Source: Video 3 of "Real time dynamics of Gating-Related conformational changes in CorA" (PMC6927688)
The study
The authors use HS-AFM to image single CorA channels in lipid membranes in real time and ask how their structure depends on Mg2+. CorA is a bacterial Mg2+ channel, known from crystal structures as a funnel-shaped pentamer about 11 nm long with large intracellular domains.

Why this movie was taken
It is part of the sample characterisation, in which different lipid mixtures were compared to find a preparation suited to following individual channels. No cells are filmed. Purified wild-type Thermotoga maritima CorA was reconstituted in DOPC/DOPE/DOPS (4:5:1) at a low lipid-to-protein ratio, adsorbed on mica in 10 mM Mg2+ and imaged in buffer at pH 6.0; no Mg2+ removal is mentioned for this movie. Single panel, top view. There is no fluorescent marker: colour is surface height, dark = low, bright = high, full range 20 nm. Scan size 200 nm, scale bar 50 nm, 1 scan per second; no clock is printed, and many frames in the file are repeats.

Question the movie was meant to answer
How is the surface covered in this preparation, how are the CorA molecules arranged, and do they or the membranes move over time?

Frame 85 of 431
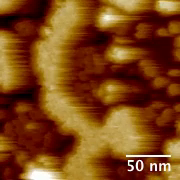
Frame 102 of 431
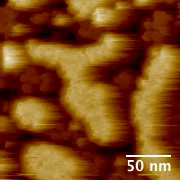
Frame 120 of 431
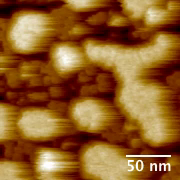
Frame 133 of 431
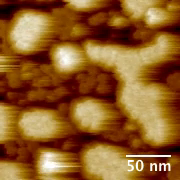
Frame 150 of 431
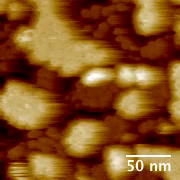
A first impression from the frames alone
Visible low units look far too slow for freely diffusing membrane proteins: they pause long enough to be drawn, then relocate by about one width. Seen: many low units appear as compact discs about 10-15 nm wide, yet the arrangement differs a scan or two later. Derived from scan geometry: at 200 nm per 1 s scan, a 12 nm unit is drawn in about 0.06 s. A unit that stays within about 3 nm during drawing but moves about 10 nm in 1 s implies an effective diffusion coefficient of only tens of nm2/s. Established: single membrane proteins in free fluid bilayers typically move near 1 um2/s, which would smear them completely. Inference: the units are not simply floating in an ordinary fluid bilayer as the notes suggest. They may stick and hop on mica, drag through a supported lipid film, or be caged by neighbours. A faster population could be present but invisible in the smooth floor.

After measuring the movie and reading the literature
Some crowded channels drift slowly, as authors noted
In three loosely packed places in this movie, CorA channels keep their shape while being scanned but are largely rearranged by the next scan, which means slow motion of roughly ten to several tens of square nanometres per second, and the movie cannot tell steady drifting from sticking and hopping.

Two needed tests are missing: no movie here varies the tip force, and none scans this sample fast enough to watch one molecule move. Cause and mode of motion are therefore open.

What is seen is narrower than the first reader wrote. Of 14 low-layer field-series measured the same way, 4 (three places) lose most of their pattern in one scan (correlation 0.13-0.41), 5 are intermediate (0.58-0.71) and 5 hardly change (0.84-0.95). The field beside the branched patch is mobile; the pocket by the three-armed piece is only intermediate. Compact patches in the same runs stay at 0.91-0.95, so drift, splicing or a changed tip do not explain the rearrangement.

While being drawn, the mobile units stay as intact as static ones (slow-axis ratio 0.91-0.95 against 0.93). Simulated hard discs in steady Brownian motion match the loss between scans at 10-20 nm2/s and the intact shapes up to about 75. At 1000 and above they shred into streaks. The reader's order of magnitude holds, and these visible units are far slower than proteins near 1 um2/s. The exact value is soft: grey-level correlations run higher than occupancy ones (0.13-0.41 against -0.02-0.24), and the scans are assumed to be 1 s apart.

'Pause, then jump one width' is not shown. Matching discs between scans is near random. I also simulated sticking and hopping: at moderate coverage it fits as well as steady motion, so the data cannot choose. Crowding by hard contact alone is not enough, since fast crowded discs still streak. Drag from mica or a lipid-poor film, or attraction between channels, is inference. A hidden fast population was sought with a positive control: injected streaks covering 2% were detected, and the real gaps showed almost none, though particles too quick for the feedback would escape.

Other movies give weak support. Lag-1 correlations are 0.35-0.52 in all four Video 2 panels and 0.36-0.37 in both Video 7 clusters, but most of that persists over five scans and no static control was measured.

The source paper already reports the qualitative result: 'only slowly moving molecules' in the text and 'areas of slowly moving molecules' in the Video 3 legend, shown in Figure 1d,e. The nearest other paper opened finds nanotube porins on mica mostly below 1000 nm2/s and cites 10 nm2/s for ATP synthase rotors, slowed by the support. What is left is a rough number for CorA and the patchwork of mobile and frozen areas; this is ordinary for the method.

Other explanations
1) Stick-and-hop: fits equally well, so not excluded; 0.35 as the main mode against 0.55 for steady Brownian motion. Evidence for neither; needs faster scans. 2) Tip pushing as a main cause, 0.15: no movie varies force, so untested. Against: compact patches stay in the same scans and the paper estimates about 1.5 kBT tip input, but compact packing itself may resist the tip. 3) Drift, splicing, tip change: below 0.03 as cause of rearrangement, by the static controls. 4) Hidden fast population: 0.03. My first gap-noise test was flawed because it selected dark pixels and so discarded streaks. Redone without that selection and with a positive control, gap streak fraction was 0.0002 and 0.0000 in two loose fields; injecting 2% full-height streaks gave 0.011 and 5% at about a third height gave 0.0044. This holds only for objects the feedback can follow. 5) Hard-core caging alone: 0.05; simulations at 0.40 and 0.55 coverage with fast discs still streak. Attraction between channels and mica or lipid drag remain open; I did not simulate attraction.

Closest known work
Nearest opened: PMC7368039, nanotube porins in DOPC/DMPC on mica by HS-AFM: mostly below 1000 nm2/s, and it cites 10 nm2/s for ATP synthase rotors in POPC on mica, slowed by the support. Same phenomenon and range; sparse nanotubes rather than crowded CorA. PMC6927688 (source, opened): same movie, slow motion stated, no number. PMC12412613 (opened): FocA/GlpF clusters in supported bilayers; measures cluster edges and lipid mobility. PMC6255864 (opened): annexin-V at 0.8 um2/s appears as streaks in scans; immobile in lattices. PMC3623704 (opened): simulated crowding slows proteins. The 2012 HS-AFM OmpF motion paper (Nature Nano 7:525) is cited there and was not opened. Left as new: only a rough number for CorA and the regional spread of mobility.

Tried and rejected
Disc tracking: too few discs and near-random matching, so no step distribution. Phase correlation on raw frames locked to the scale bar; replaced by registration on tall patches. Early regions included tall edges and gave spuriously high correlation; redone with masking. First gap-noise test was selection-biased; replaced. My earlier view that steady Brownian motion makes stick-hop unnecessary was checked by simulating stick-hop: both fit, so I withdraw any preference based on these data. At 0.55 coverage 10 nm hops are mostly blocked and do not fit. Seven literature searches were mostly off topic.

